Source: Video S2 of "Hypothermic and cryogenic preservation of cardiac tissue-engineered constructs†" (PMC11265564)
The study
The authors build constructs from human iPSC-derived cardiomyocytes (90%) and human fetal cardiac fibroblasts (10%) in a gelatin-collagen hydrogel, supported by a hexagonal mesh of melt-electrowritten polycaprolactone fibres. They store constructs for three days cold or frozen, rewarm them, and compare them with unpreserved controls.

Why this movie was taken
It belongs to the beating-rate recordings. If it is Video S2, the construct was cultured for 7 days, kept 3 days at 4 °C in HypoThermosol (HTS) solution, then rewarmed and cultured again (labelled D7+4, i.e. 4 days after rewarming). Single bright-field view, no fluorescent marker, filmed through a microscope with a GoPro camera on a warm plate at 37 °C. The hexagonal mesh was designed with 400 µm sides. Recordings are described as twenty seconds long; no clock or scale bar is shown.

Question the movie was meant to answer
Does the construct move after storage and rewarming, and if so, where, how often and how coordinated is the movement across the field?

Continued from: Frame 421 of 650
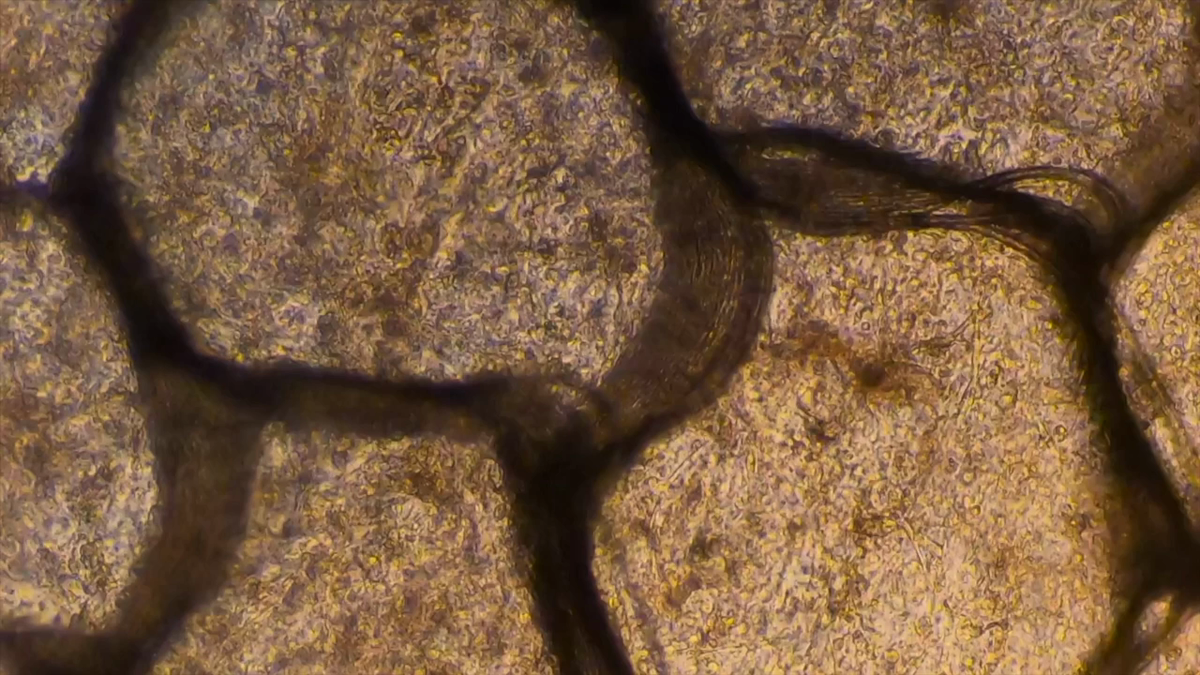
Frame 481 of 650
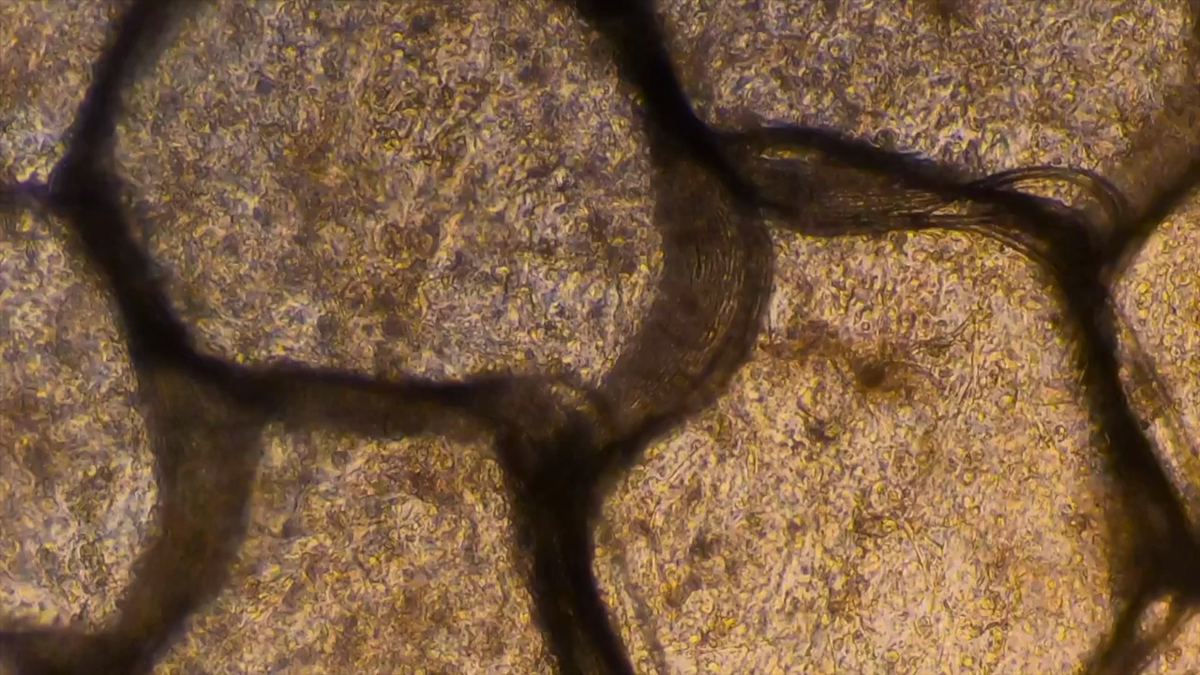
The junction patch of the large left-hand pore continues alone for much of this interval, beating twice over about 1.8 s if the recording lasts twenty seconds. The chain of elongated cells in the right-hand pore finishes relaxing but does not quite regain its original position. Some cells may keep residual tension, or the gel may have yielded slightly under the pull; viscoelastic creep of a collagen-gelatin matrix could do this.

Toward the end, a further group tightens in the pore above the splayed fibres, away from the group that held a long contraction there earlier. The earlier group does not respond, so neighbours inside one pore again fail to share excitation.

The cardiomyocytes evidently retain automaticity and can turn excitation into force. What the construct lacks, at least in this view, is a common rhythm.

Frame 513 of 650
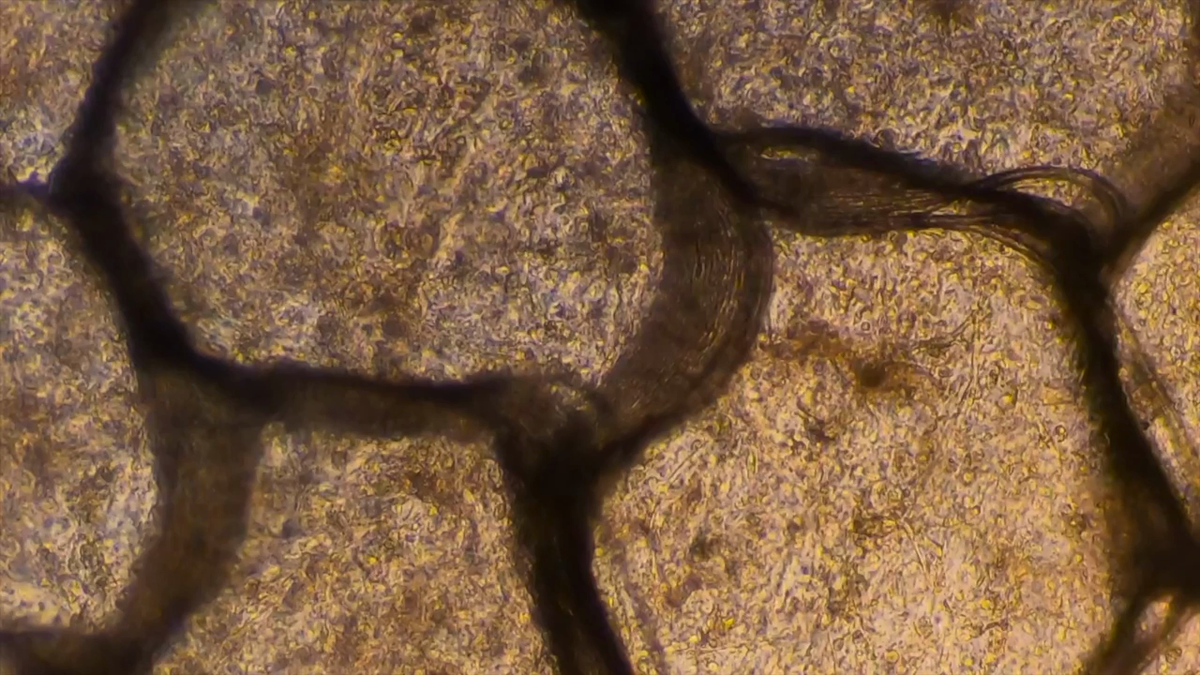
The junction patch of the large left-hand pore gives one full beat over about 1 s, if the recording lasts twenty seconds, shortening toward the fibre junction and returning. The strip moves as a unit again, so cells within it remain coupled to one another even though other groups ignore it.

The group that tightened last in the pore above the splayed fibres eases back only partly, another slow relaxation. The tissue beside the curved wall in the right-hand pore stays at rest.

This contrast between a quick, regular patch and slow, occasional ones fits small islands with different pacemakers. In a well-coupled sheet, the fastest pacemaker normally captures the rest; here the roughly once-per-second patch does not. Pacing the construct while imaging voltage would show whether the slow islands can follow a faster rate or are limited by long recovery.

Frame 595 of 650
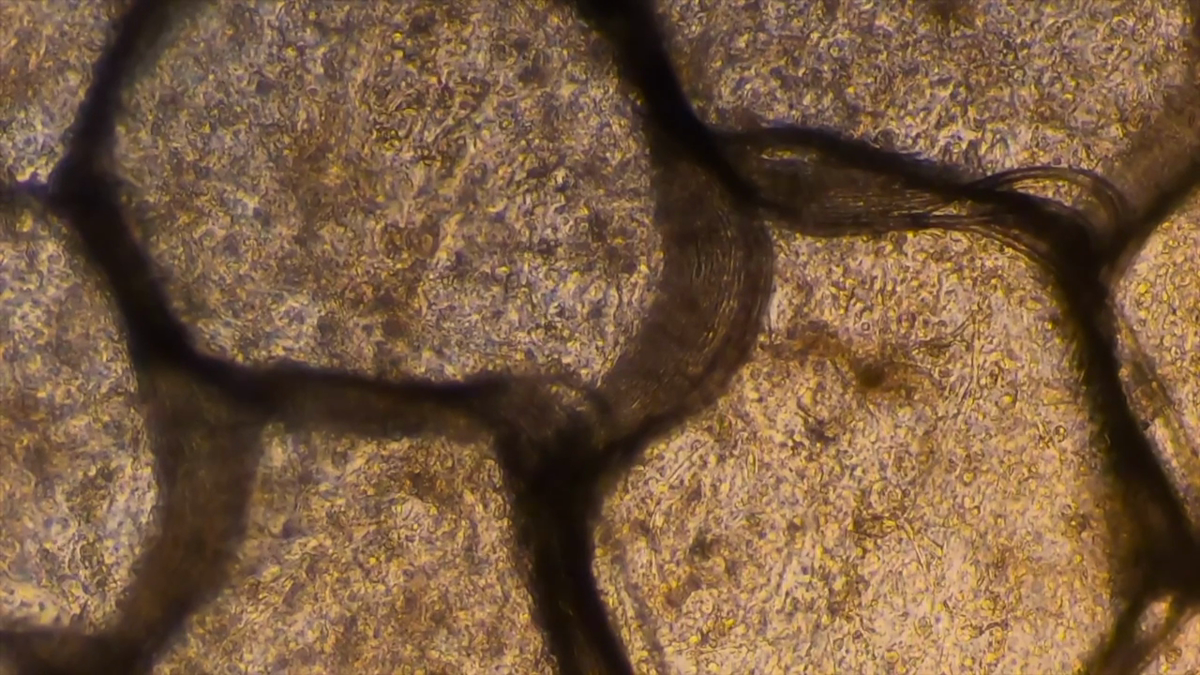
The junction patch of the large left-hand pore beats twice and then misses: no clear beat comes at the end of the interval, when its rhythm of about one per second called for one, if the recording lasts twenty seconds. At most a faint stir appears there. A blocked impulse, a skipped pacemaker discharge, or calcium release too small to move the gel would each look like this.

The group by the thick wall of the lower pore contracts for a fourth time and relaxes within about 0.8 s. Its beats have been 4 to 5 s apart, so it too seems to have its own slow pacemaker.

The right-hand pore stays quiet, with its forked cell and elongated chain at rest. Persistent beating in some islands argues against general energy failure or contracture, but cannot show how many cardiomyocytes are dead or silent between them.

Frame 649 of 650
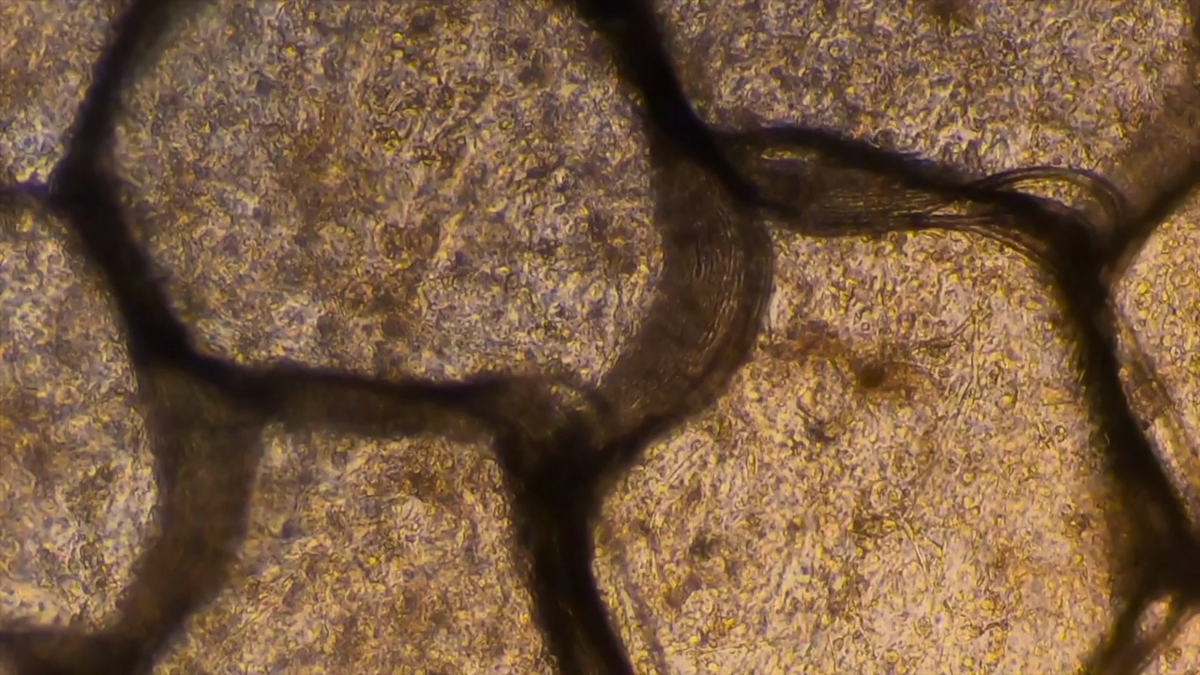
The construct ends the recording with several groups active. The junction patch of the large left-hand pore resumes after a pause of about two cycles, showing that its rhythm was interrupted and not lost. The forked cell in the right-hand pore twitches for a third time, and a group in the lower pore that held a contraction earlier pulls again and is still shortened at the last moment. Tissue at another spot in that pore shifts weakly as well.

The construct therefore moves, but in scattered islands. One island beats about 60 times per minute when regular; others contract only every 4 to 10 s, and some were seen once. They do not share timing, so no single rate describes the tissue.

The likeliest reading is surviving, excitable cardiomyocytes with weak electrical coupling between groups, though local differences in recovery time could add to it. The movements are too small and local to shift the mesh visibly. Voltage or calcium imaging with pacing would test whether the quiet tissue between islands is dead, passive or merely uncaptured.

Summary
The construct is designed to beat: firing iPSC-derived cardiomyocytes excite neighbours through gap junctions, calcium enters and is released from internal stores, and myosin shortens the cells. Matrix and fibroblasts pass force to the polycaprolactone mesh, whose recoil helps lengthen the tissue again. None of these molecular steps is visible here.

The tissue beats, but only in small, scattered islands. Times assume a twenty-second recording. The most regular island lies along the lower edge of the large left-hand pore, beside the junction where the curved wall begins. It gives 19 clear beats, the first peaking at frame 9, about one second apart, each lasting about half a second; one beat is missed near frame 597 (about 18 s). Other islands are slower. The forked cell in the right-hand pore twitches near frames 83, 391 and 633. A group by the thick wall of the lower pore contracts near frames 105, 277, 407 and 559. Three groups hold their contractions for a second or more: one in the pore above the splayed fibres (frames 57–108), one in the lower pore (283–330, and again from 629), and a chain of elongated cells in the right-hand pore that pulls once from frame 389 and relaxes slowly. Walls and pigmented spot show no resolvable stroke.

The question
The movie answers this. The construct moves, locally and weakly: only about 4% of the tissue area in view shifts clearly, usually by less than a micrometre if the mesh sides are near 400 µm. The main island beats about 60 times per minute; others contract every 4 to 10 s or were seen only once. Cells move in step within an island, but the islands do not share a rhythm, even inside one pore, so there is no coordinated beat across the field.

If this is the HTS-stored construct, some cardiomyocytes recovered automaticity and contraction. The movie that file order makes the unpreserved control shows movement over about a third of its tissue, with larger excursions, yet its patches also keep at least two rhythms. Poor synchrony therefore need not come from storage; less moving tissue might, but one field each cannot establish it. The movie that file order makes fast-frozen showed no such patches when examined the same way. Brief jolts of the whole field near frames 101, 313 and 573 are vibration.

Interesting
1. Some islands stay shortened for about 1.5 s, while the junction island relaxes in a few tenths of a second. Long action potentials, slow calcium reuptake or fused twitches could explain this (moderate confidence that they are cardiomyocyte contractions, low on the mechanism). Record voltage and calcium together in slow and fast islands, then test whether blocking late sodium current or boosting calcium reuptake shortens them.

2. The roughly once-per-second island never captures its neighbours. Few gap junctions, fibroblasts or dead cells between islands, or long refractory periods could block conduction (low to moderate confidence). Stain connexin 43, troponin T and vimentin after mapping the movement, and pace from one pore while imaging calcium in the next. In the companion calcium movie that file order makes the HTS construct, cells show repeated calcium transients, so this test is feasible.

3. An elongated, forked cell and a chain of elongated cells make some of the clearest movements, while much of the rounded, granular tissue stays still. Spread cells may have better-aligned sarcomeres and firmer attachment, but they are also easier to see moving (low confidence). Staining for α-actinin and troponin T at the mapped positions, with a live/dead dye, could link shape to function.

